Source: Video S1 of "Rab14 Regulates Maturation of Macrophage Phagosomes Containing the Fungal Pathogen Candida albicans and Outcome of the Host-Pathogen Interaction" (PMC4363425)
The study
The authors film living mouse macrophages meeting the fungus Candida albicans, which can switch from round yeast cells to filamentous hyphae. They test what the trafficking GTPase Rab14 does during uptake and in the phagosome, the membrane compartment that encloses an engulfed particle.

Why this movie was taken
To follow tagged Rab14 in macrophages given live C. albicans in yeast form. The cells are RAW 264.7 mouse macrophages transfected with eGFP-Rab14 (green); the fungus has no fluorescent label. Layout: top left, green fluorescence; top right, differential interference contrast; bottom left, merge of the two; bottom right, empty. Imaging was at 37°C, with about 3 fungal cells per macrophage. The methods give one image per minute over 6 h; the movie appears to be an excerpt. The frames shown have no clock or scale bar. Many of the 74 stored frames are repeats (about 31 distinct).

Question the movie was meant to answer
Where is eGFP-Rab14 in the macrophage before, during and after uptake of a yeast cell, and does its distribution change over time?

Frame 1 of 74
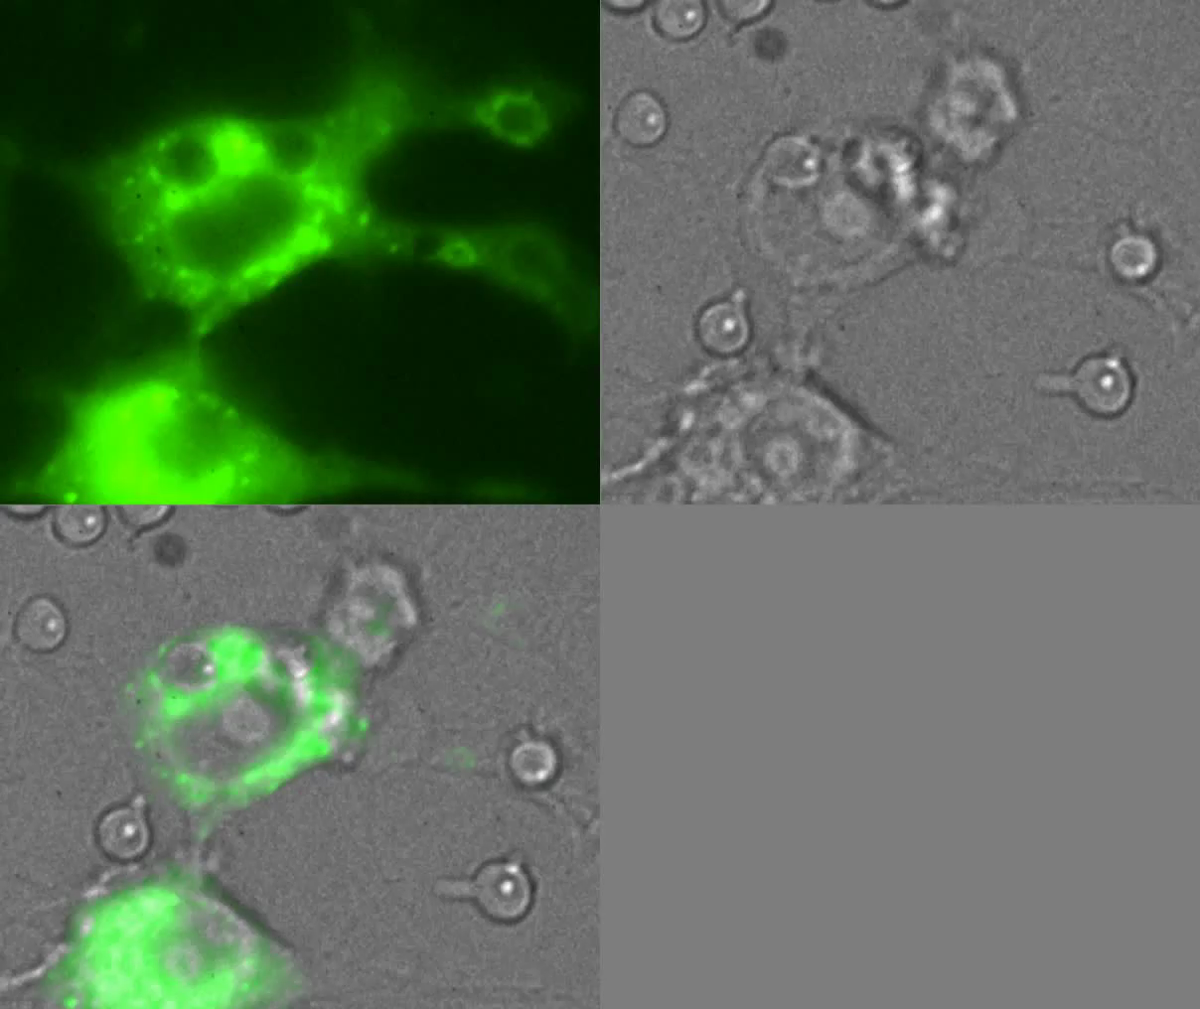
A macrophage that engulfs a yeast cell wraps it in plasma membrane, then remodels this phagosome by exchanging membrane with endosomes and lysosomes. Rab GTPases direct that traffic, binding membranes when GTP-loaded and returning to the cytosol when GDP-loaded. In other work, Rab14 sits on Golgi and early or recycling endosomal membranes. The movie asks whether it also joins the *Candida* phagosome, and for how long.

Two eGFP-Rab14-expressing macrophages dominate the field. In the central one, Rab14 marks scattered puncta and dense patches around a dimmer nucleus, probably endosomes and Golgi-region membranes over a cytosolic pool. The lower cell expresses more, so its cytosolic haze hides detail. Ring-shaped Rab14 structures lie along the central cell's thin extensions, with no obvious yeast inside, so they may be macropinosomes or large endosomes.

Uptake has probably already begun: the central macrophage has a yeast-sized, Rab14-poor void exactly where transmitted light shows a round yeast. Bright Rab14 membrane abuts one side, but no distinct complete ring surrounds it; widefield blur could hide a thin one. A second void nearby has no clear yeast. Outside, several *Candida* cells already carry short projections, probably germ tubes, so the switch towards hyphae is under way.

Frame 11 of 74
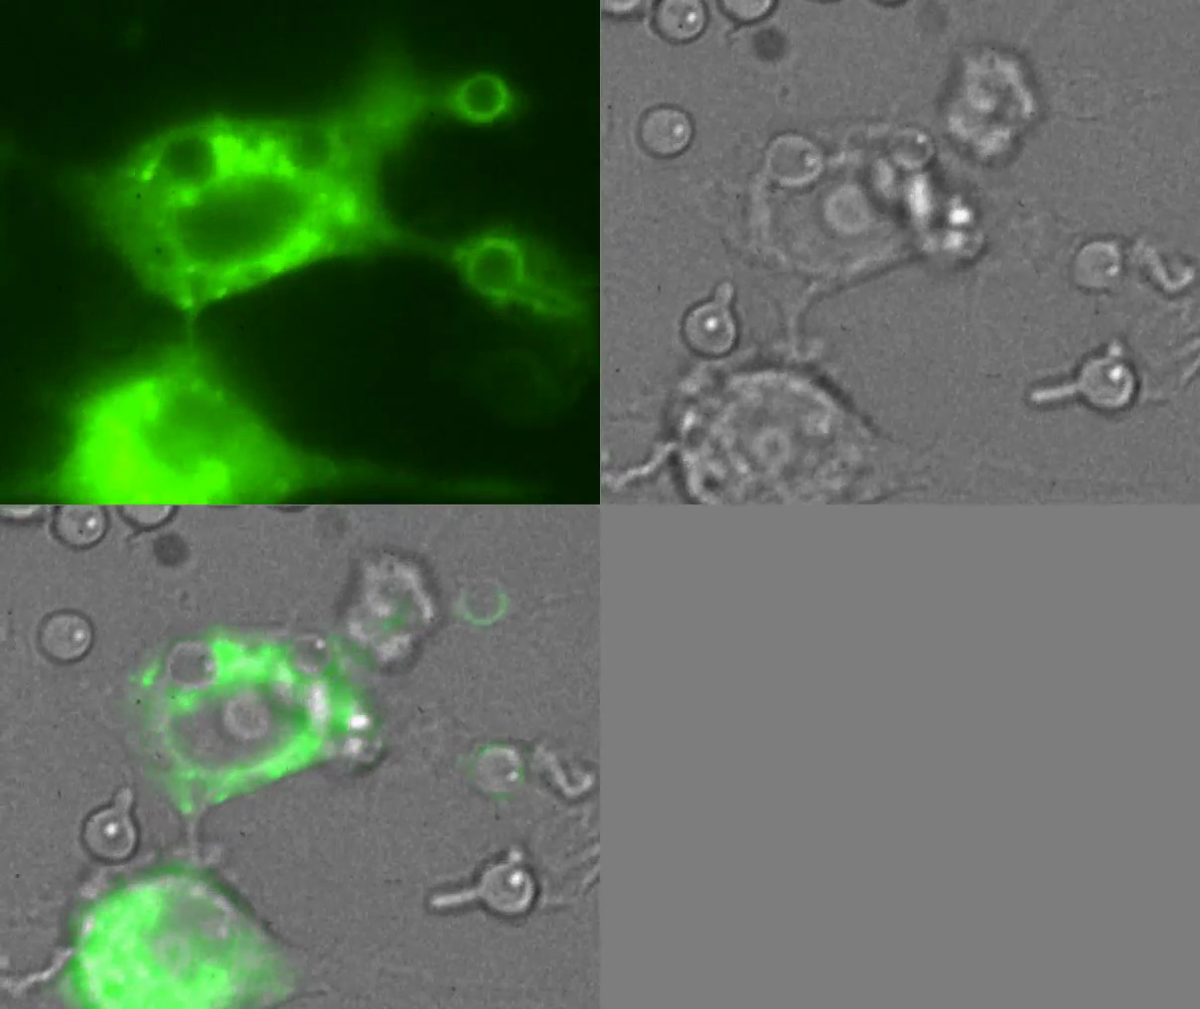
The macrophage's thin process has probably just engulfed a yeast, and Rab14 has gathered on the new phagosome. At first this yeast had only a faint Rab14 outline, possibly a phagocytic cup. Rab14 puncta then clustered around it, a distinct ring followed within a few frames, and the ring brightened as the yeast shifted toward the cell body and lost its refractile edge. Endosomes fusing with the phagosome, or Rab14 binding directly from the cytosol, could load it this fast; puncta touching the ring favour the first.

The small ring beside it vanished before the yeast's ring formed, as a short-lived macropinosome might; whether it fused is unclear. The upper ring persists around a faint disc, so its cargo remains uncertain.

The second void in the cell body now shows a yeast-like body, revising my earlier reading. Neither perinuclear yeast has a comparable ring, consistent with early, transient Rab14 recruitment but not proving it. The outside *Candida* germ tubes are lengthening.

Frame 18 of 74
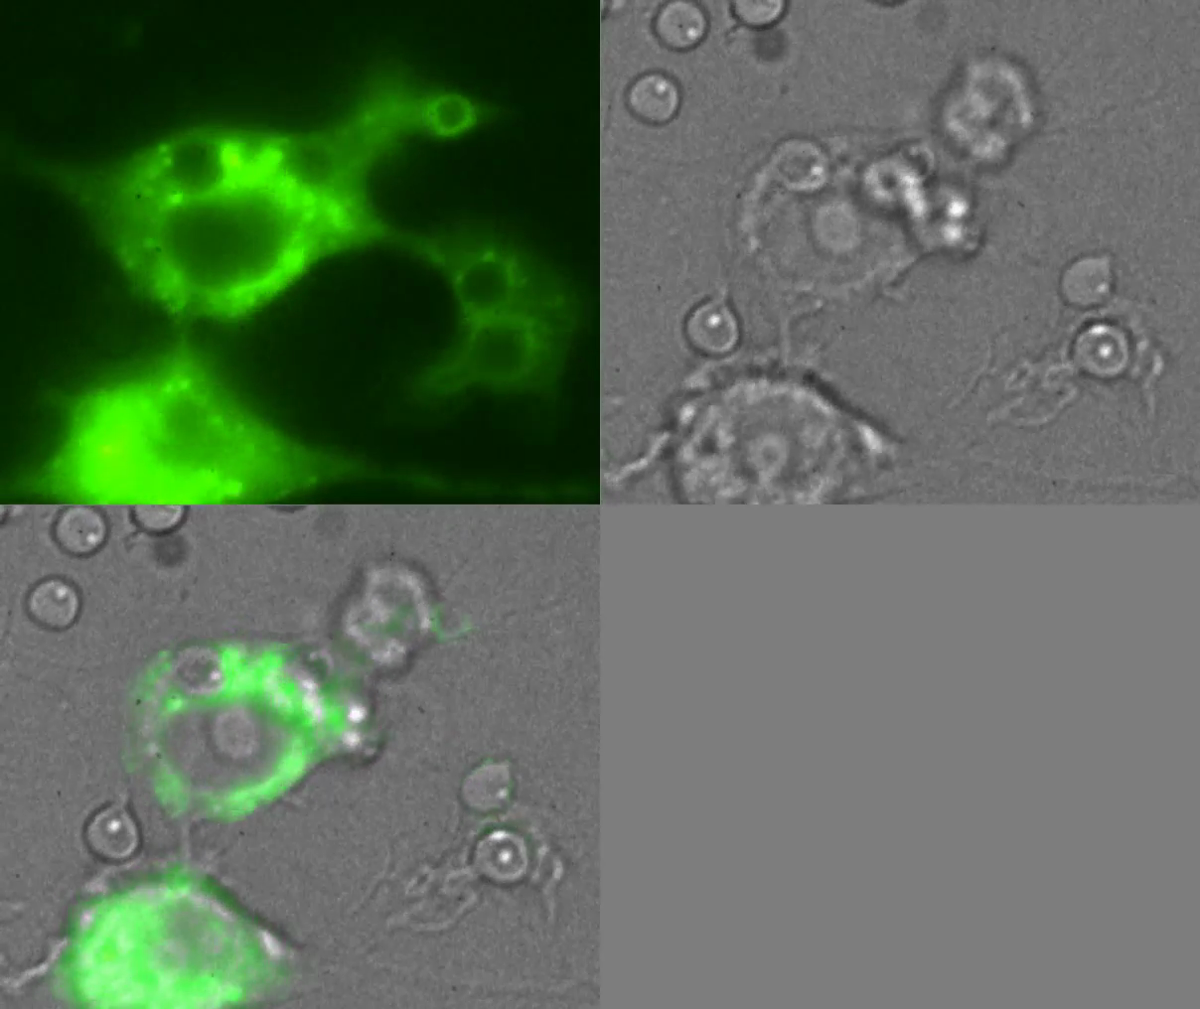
The macrophage's process is taking up a second yeast while Rab14 begins to leave the phagosome beside it. Ruffles spread around this germ-tube-bearing yeast and it moved toward its neighbour. Its germ tube is no longer distinguishable, perhaps because the cell tipped end-on or the ruffles obscure it. Rab14 arrived first as a faint haze in the ruffles, then as a weak outline around the yeast. That fits a cup or very new phagosome, though closure cannot be seen.

The first phagosome kept its bright ring while ruffling began, then dimmed to a thin, broken outline with puncta. Rab14 may be returning to the cytosol after GTP hydrolysis or leaving in recycling vesicles. Bleaching is unlikely because perinuclear Rab14 stays bright, but a local focus shift could contribute. This strengthens the case for transient recruitment.

The upper ring shrank as it moved toward the cell body, favouring a macropinosome losing fluid over a yeast phagosome.

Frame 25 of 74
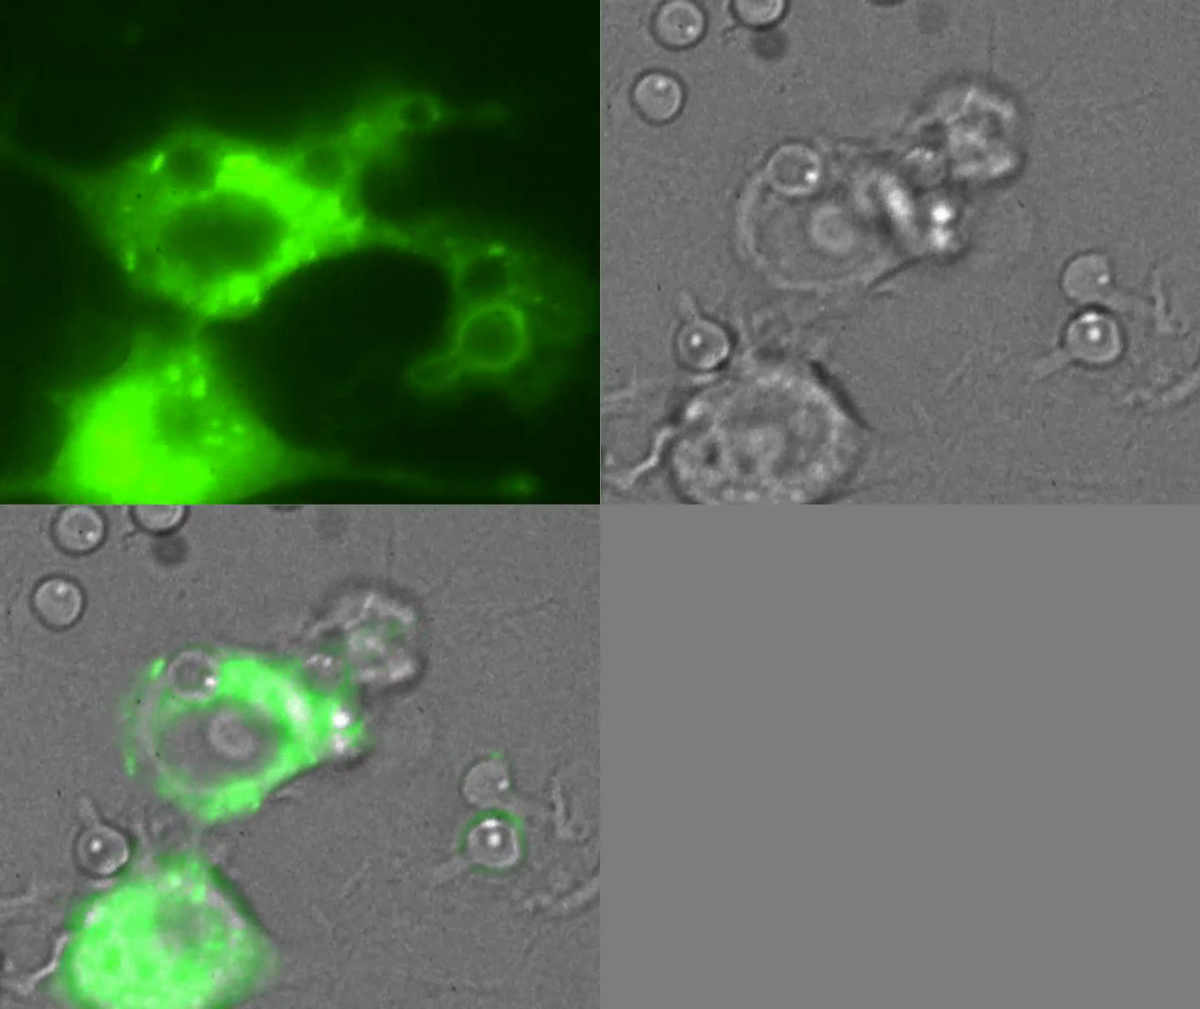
The second yeast's phagosome is now acquiring Rab14 just as its older neighbour finishes losing it. The weak outline sharpened into a bright, continuous ring with a narrow sleeve running along a projection from the yeast. As the ruffles drew away, transmitted light showed a germ tube there, so it had been hidden, not lost. The membrane evidently follows the fungus's shape, as a tight-fitting phagosome would; whether the sleeve is sealed at its tip cannot be seen.

The older phagosome keeps only a few puncta at its edge, perhaps docked endosomes or departing recycling vesicles. With two phagosomes in one process at opposite stages, bleaching or a cell-wide fall in Rab14 cannot explain the loss; phagosome age probably sets it.

The upper ring dimmed and shrank further, like a maturing macropinosome. The lower macrophage extends ruffles toward a germ-tube-bearing yeast, which has shifted toward it but shows no Rab14 ring yet.

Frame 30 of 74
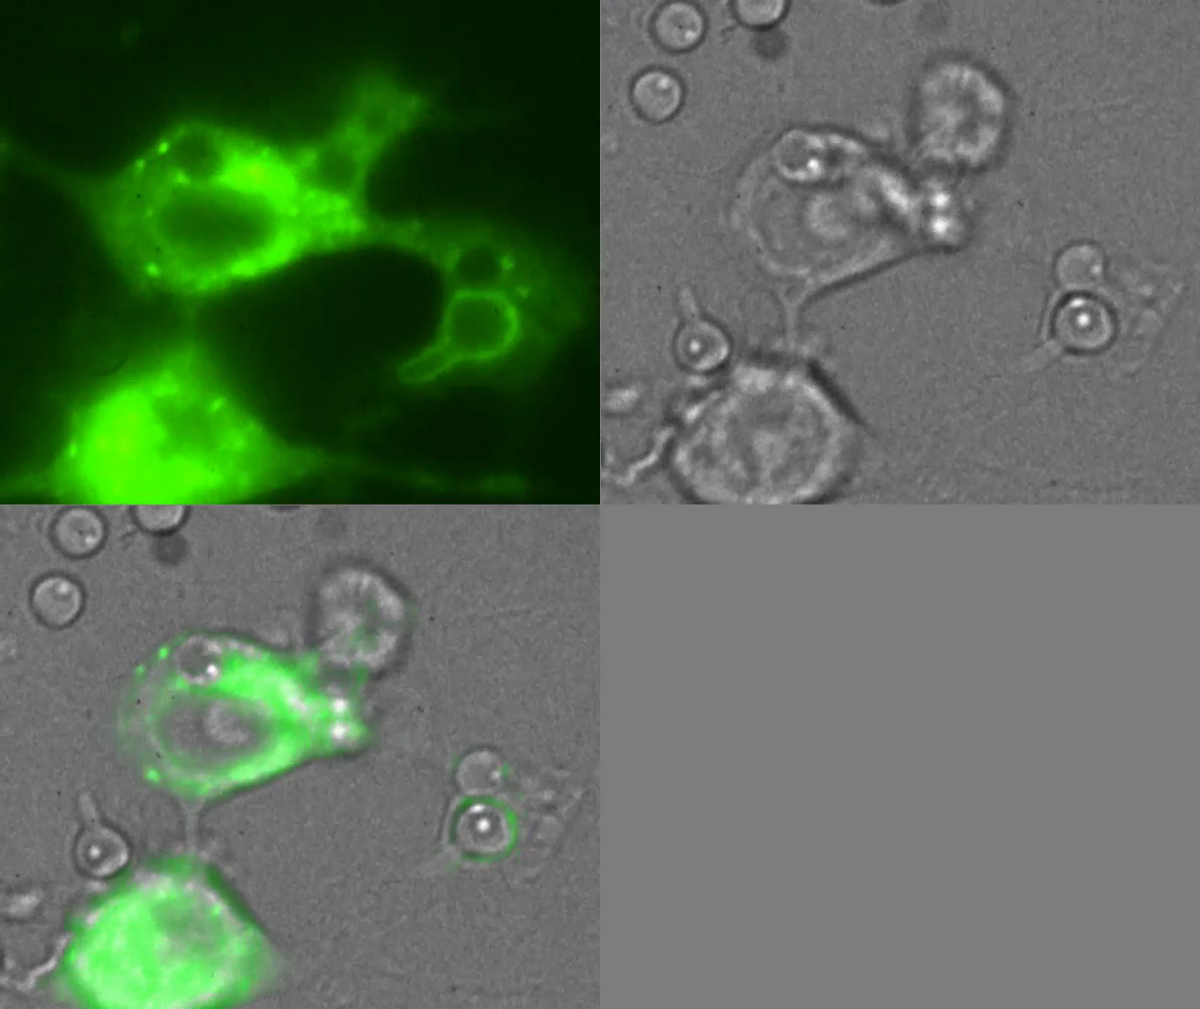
The second phagosome is holding its Rab14 coat while the fungus inside keeps its filamentous shape. Its ring stays bright through the interval, and the sleeve sharpens into two edges meeting at a rounded tip around the germ tube. That suggests one membrane encloses both yeast body and germ tube, though widefield imaging cannot prove it is sealed. Rab14 covers the growing tip as well as the round body, so local fungal shape does not obviously exclude it.

The older neighbour remains without a ring, and Rab14 puncta lie beside it rather than rebuilding a coat. Its loss therefore looks sustained rather than a brief flicker. The pair has also edged toward the cell body, probably pulled by the macrophage's cytoskeleton.

The upper vacuole loses its bright Rab14 rim but does not vanish: as the thin process around it shortens, it is carried toward the cell body as a Rab14-poor void. A macropinosome would mature in this way, shedding an early Rab while the vacuole itself survives, so Rab14 loss is not peculiar to fungal phagosomes. The lower macrophage's germ-tube-bearing yeast has neither moved noticeably nor gained a Rab14 ring, so its uptake remains unproven.

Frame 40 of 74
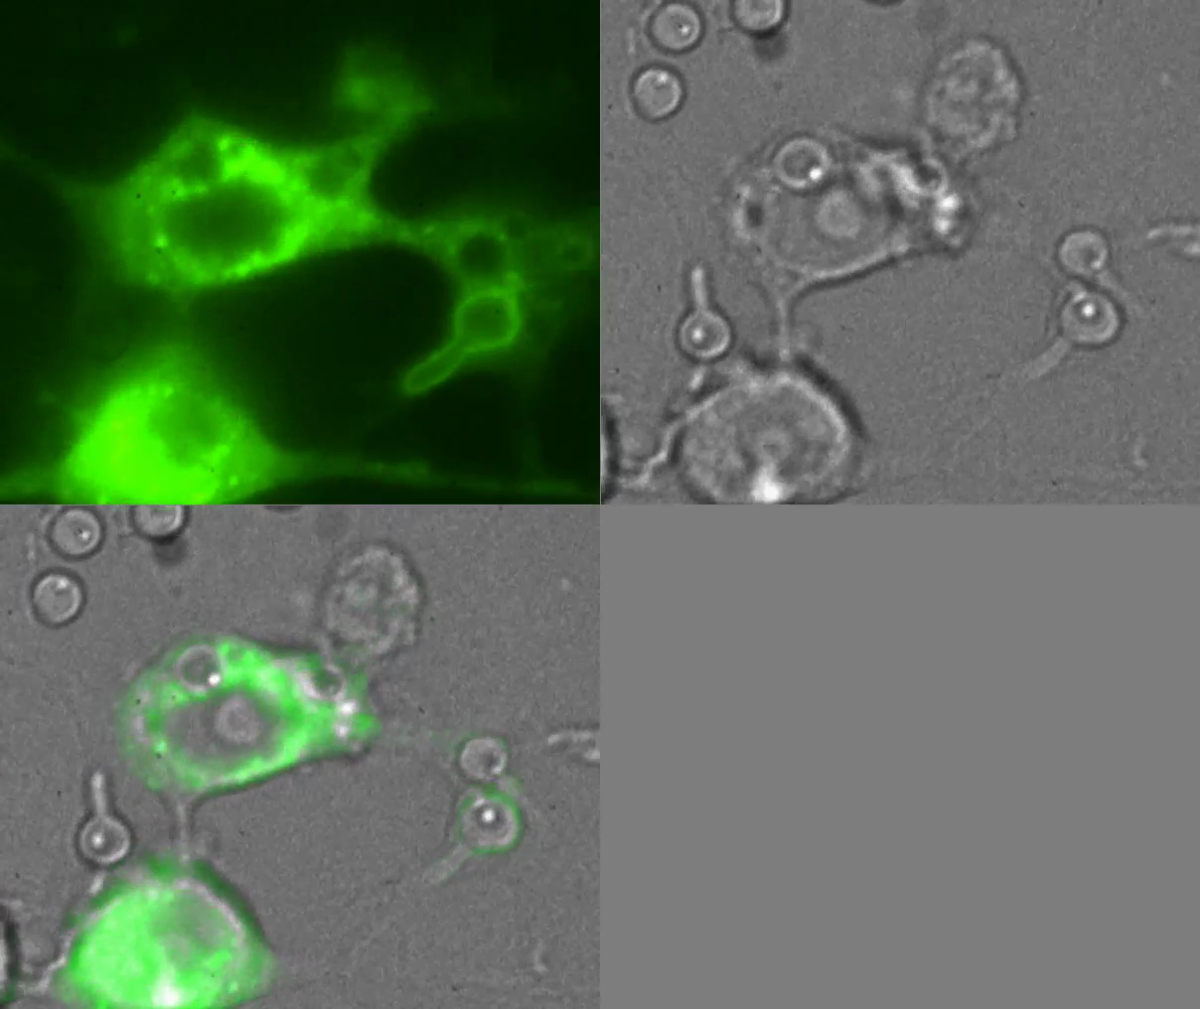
The germ tube keeps elongating inside the second phagosome, and the Rab14-coated membrane lengthens with it: the sleeve is now about a quarter longer and still ends in a rounded tip, and the coat around the yeast body is as bright as before. Extending the sleeve takes extra membrane, probably supplied by fusing vesicles. Small Rab14 puncta, and briefly a tiny ring, beside the phagosome could be such donors, but no fusion is seen.

The first yeast, still ringless, has probably germinated too: transmitted light shows a pale, even-width strand growing from its side past the second yeast. It seems to have entered without a tube, shed Rab14, then filamented without regaining a coat. The second yeast carried a germ tube at uptake, and its coat has already outlasted the first, so phagosome age alone does not set Rab14's departure. In other work, *Candida* already filamentous at uptake acquires the late marker Rab7 more slowly than *Candida* taken up as yeast (PMC4324242), so slower maturation could explain the difference; an unsealed tip could too.

Near the nucleus, Rab14 briefly concentrates in a compact body beside a yeast, then becomes less distinct, perhaps clustered endosomes. The lower macrophage's yeast lengthens its germ tube without a Rab14 ring and drifts slightly away from the cell.

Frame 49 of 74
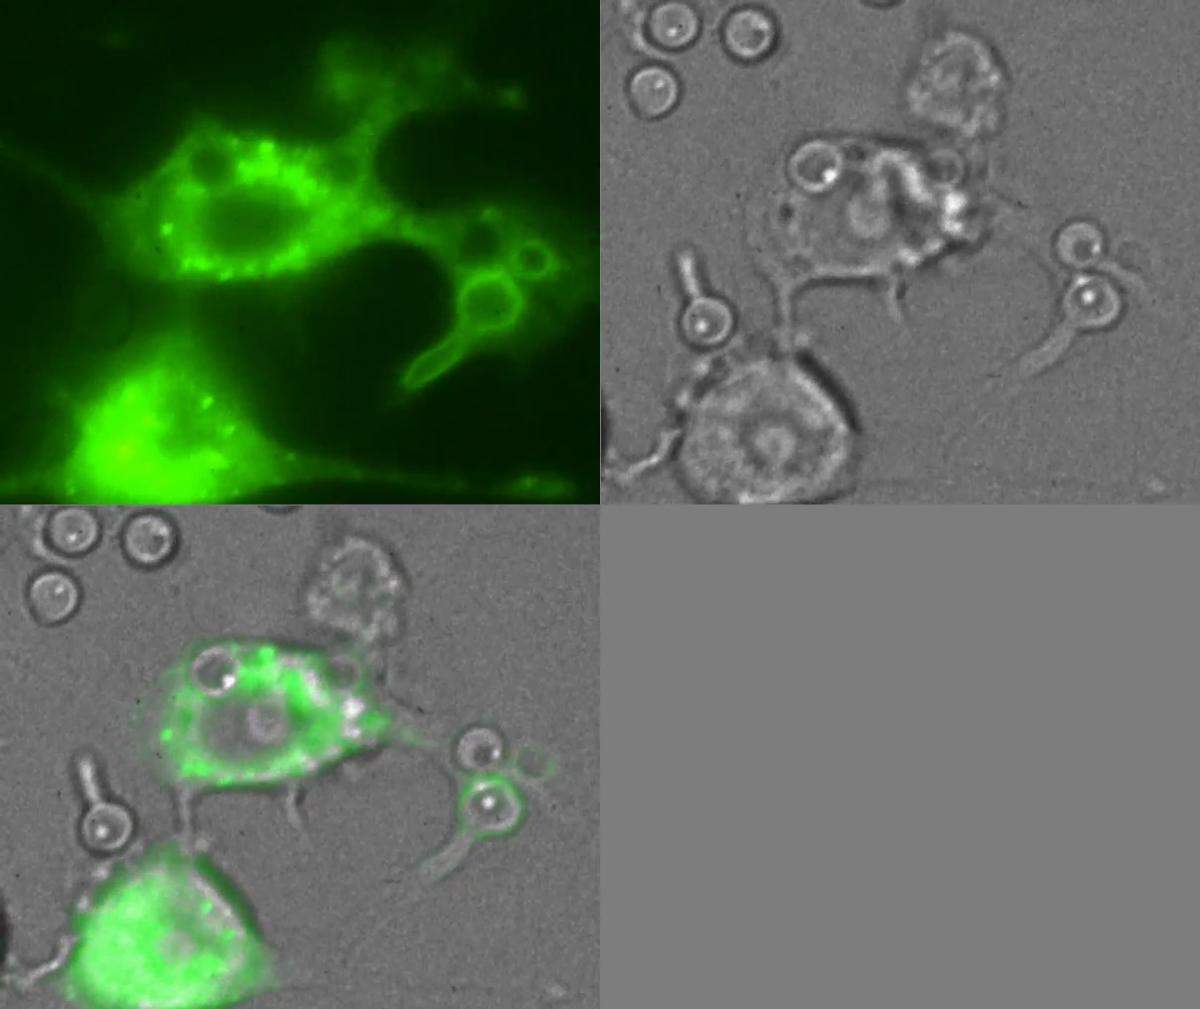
The macrophage's process has formed another Rab14-coated vacuole, probably a macropinosome: a fluid-filled vesicle pinched off from the cell surface. A faint ring beside the two yeasts became clearer, with puncta on its rim, then contracted and brightened as it moved toward them. Transmitted light shows only a faint disc there, without a refractile yeast. The shrinkage fits fluid loss, while the brightening could reflect endosome fusion, fresh Rab14 binding or the same Rab14 on less membrane.

The older yeast next to it stays ringless, although its probable germ tube is still there, so Rab14 remains available locally and its absence is specific to that phagosome. A growing filament alone is evidently not enough to bring Rab14 back. The second yeast's phagosome keeps a bright, continuous coat, at least as strong as at the start of the interval. Its sleeve lengthens by only about a tenth, yet Rab14 persists, so retention does not obviously require rapid membrane expansion.

The yeast by the lower macrophage still lacks a Rab14 ring.

